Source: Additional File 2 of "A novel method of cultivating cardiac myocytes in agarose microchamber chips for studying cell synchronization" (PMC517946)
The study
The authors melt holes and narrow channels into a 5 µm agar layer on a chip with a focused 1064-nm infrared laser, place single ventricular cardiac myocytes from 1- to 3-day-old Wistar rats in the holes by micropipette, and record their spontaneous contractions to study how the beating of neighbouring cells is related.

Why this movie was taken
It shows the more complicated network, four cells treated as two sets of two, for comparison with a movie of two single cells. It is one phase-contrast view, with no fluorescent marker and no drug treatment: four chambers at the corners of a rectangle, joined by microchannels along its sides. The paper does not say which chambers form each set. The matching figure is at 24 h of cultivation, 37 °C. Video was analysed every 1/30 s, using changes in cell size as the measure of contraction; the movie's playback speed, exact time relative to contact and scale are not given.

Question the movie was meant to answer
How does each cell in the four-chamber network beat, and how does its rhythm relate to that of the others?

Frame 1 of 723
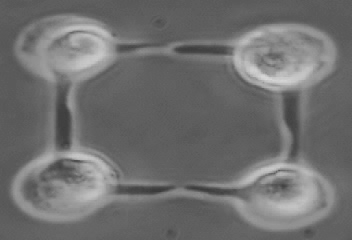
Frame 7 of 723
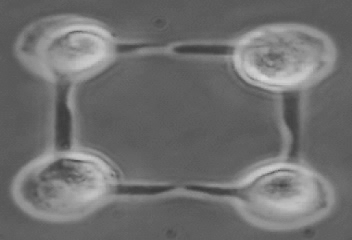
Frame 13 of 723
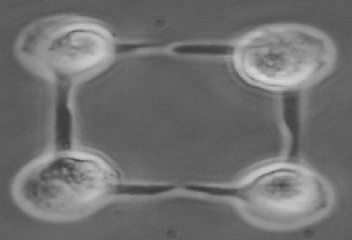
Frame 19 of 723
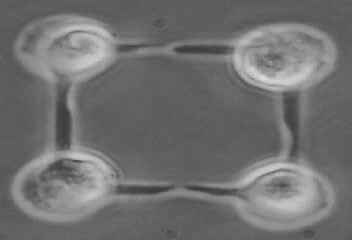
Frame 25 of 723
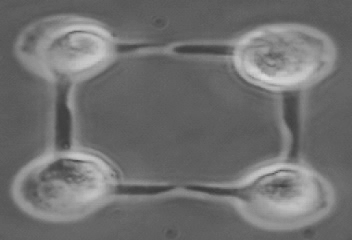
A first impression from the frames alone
The 'independent' phase looks like transient 3:2 locking: three tapered-pair beats for every two granular-pair beats. The notes treat the pairs as independent until about frame 200. Their own beat onsets (tapered pair 47, 70, 89, 116, 137, 154, 178; granular pair 38, 72, 107, 144, 173) suggest a repeating 3:2 pattern. From 38 to 107 the granular pair advances 69 frames in two beats, and from 47 to 116 the tapered pair advances 69 frames in three. Granular beats alternate between leading the nearest tapered beat (about 9, 9, then 5 frames early at 38, 107 and 173) and trailing it (about 2 and 7 frames late at 72 and 144). Weakly coupled oscillators are known to pass through rational ratios before 1:1. If so, the pairs were already interacting and the change near 200 was a switch of locking ratio, not the start of coupling. Only about two full cycles are visible, and pairs whose free periods happen to stand near 2:3 would look similar for a while.

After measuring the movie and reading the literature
Brief 3:2 heart-cell rhythm is probably coincidence
Before two pairs of beating heart cells fell into step, three beats of one pair briefly matched two of the other, but the match covers only three of six slow beats, arises about as often in shuffled rhythms, and is preceded in the paper's own longer trace by nearly one-to-one beating.

Four neonatal rat heart cells beat as two pairs, left and right, until they fall into step near frame 200. The first reader proposed that they were already locked, three right-pair beats to two left-pair beats, so that frame 200 was a change of ratio. What cannot be tested comes first: this is one network without perturbation, so neither coupling nor its absence can be shown.

I extracted a contraction signal from each cell and interpolated onsets. The reader's beat times are accurate, and the coincidence exists: two slow intervals from 38 to 107 last 68 frames, three fast ones from 46 to 116 last 69. But the list omitted the earliest beats. With them, the 3:2 phase is constant in three of six slow beats, then moves over half a cycle. Its concentration, 0.34, is what shuffled trains give. The best three-beat stretch is borderline (p=0.056 after allowing for the search), and loses support as the tolerance is relaxed. The same method gives 0.99 in 22 beats of later 1:1 beating. It would miss a loose lock, not a tight one.

The stronger evidence is in the paper. Figure 1E plots one cell of each pair for 11 slow beats before the movie. Aligned to the movie with a 1.2-frame residual, the right pair advances about 1.07 cycles per left beat, not 1.5, at two rates: about 1.35 at first, then 0.95. In all 17 pre-lock beats the longest 3:2 run is three. The movie's ratio arises because the left pair slows to intervals of up to 38 frames, then speeds up. This does not exclude a brief 3:2 episode confined to the movie.

Nor does it show independence. Just before the movie seven successive left beats fall within five frames of a right beat, but significance depends on the cut-off and fades with reading error. In the movie an early left beat goes with a short right interval (six intervals, r=0.87); with earlier beats added it vanishes (15 intervals). Loss and recovery of synchrony is reported for heart cells bridged by fibroblasts (PMC3123623), and slips before entrainment in theory (PMC5797104).

The two-cell movie shows no comparable episode, with only four early beats to judge by. The source text mentions no ratio.

Verdict: beat times right, 3:2 locking unsupported; most likely two irregular rhythms matching for three beats while one pair slowed. Why it slowed is unknown.

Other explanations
1. Real transient or loose 3:2 locking (about 10%). For: R=0.98 for 3 beats. Against: search-corrected p=0.056, broken at the next beat, same 3-beat maximum in 17 beats.

2. Weak coupling already present, with near-1:1 slips, the 3:2 match being incidental (about 20%; this is a version of the best explanation, not exclusive of it). For: in Fig. 1E just before the movie 7 of 7 consecutive c beats lie within 5 frames of a d beat, lag drifting from about -4 to +3. Against: p depends on the cut-off: 0.29, 0.24, 0.044, 0.034 for 3, 4, 5, 6 frames, and about 0.10-0.11 at 5-6 frames once reading error is allowed for. Pooled 1:1 concentration over 17 beats is R=0.22, p=0.53. Similar free periods would do the same.

3. An early slow beat shortens the current fast interval (about 10%). For: in the movie r=0.87, p=0.022, 6 intervals. Against: r=0.02, p=0.81 in 15 intervals with pre-movie beats.

4. Imaging artefact (under 2%). No repeated neighbouring decoded frames; BR shows no deflection at the BL beat of 106.5.

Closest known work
Nearest: PMC517946 itself (opened): same recording, plots unlocked and locked trains, claims only synchronization. Left as new: nothing firm; only the reading that near-1:1 beating preceded the unlocked stretch, visible in its Fig. 1E but not discussed.
PMC3123623 (opened at passages): cardiomyocytes joined through fibroblasts lose and regain synchrony, asynchronous stretches under 30 beats. Same: alternation of synchrony and asynchrony. Differs: fibroblast bridge; it says directly connected cells did not lose synchrony once gained. No 3:2 in the passages read.
PMC1164432 (opened at passages): isolated cells fluctuate about 50% in beating frequency, networks less. Fits irregular intervals.
PMC5797104 (opened at passages): theory of paced cardiomyocytes with spontaneous, bursting (entrained plateaus with phase slips) and entrained regimes. Resembles rival 2; external probe, not cell pairs.
PMC8178324 (opened at passages): synchronization in beating clusters; no 3:2 in the passages read.
PMC5684290 (abstract opening only): model in which the more stable cell, not the faster, sets the joint rate.
Rational-ratio locking in driven heart-cell aggregates is recalled general knowledge; searches 11, 16, 23 and 24 found no open paper to test it against.

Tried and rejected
3:2 phase concentration with bootstrap and permutation surrogates (p 0.45-0.52); unwrapped range (p=0.25); best 3- and 4-beat windows with search correction (p=0.056, 0.20); longest 3:2 run at four tolerances (p 0.06-0.66); three onset thresholds and the partner cells; fast interval against slow-beat delay (movie p=0.022, with pre-movie beats p=0.81); pooled 1:1 concentration (p=0.53); near-coincidence run at four cut-offs (p 0.03-0.29, weaker with reading error); crosstalk between regions; ratio episodes in the two-cell movie. My first version called the pre-movie phase drift steady; it is not, it has two rates. Not possible: perturbation, longer pre-lock video, every-frame timing (alternate frames decoded), digital trace of Fig. 1E.

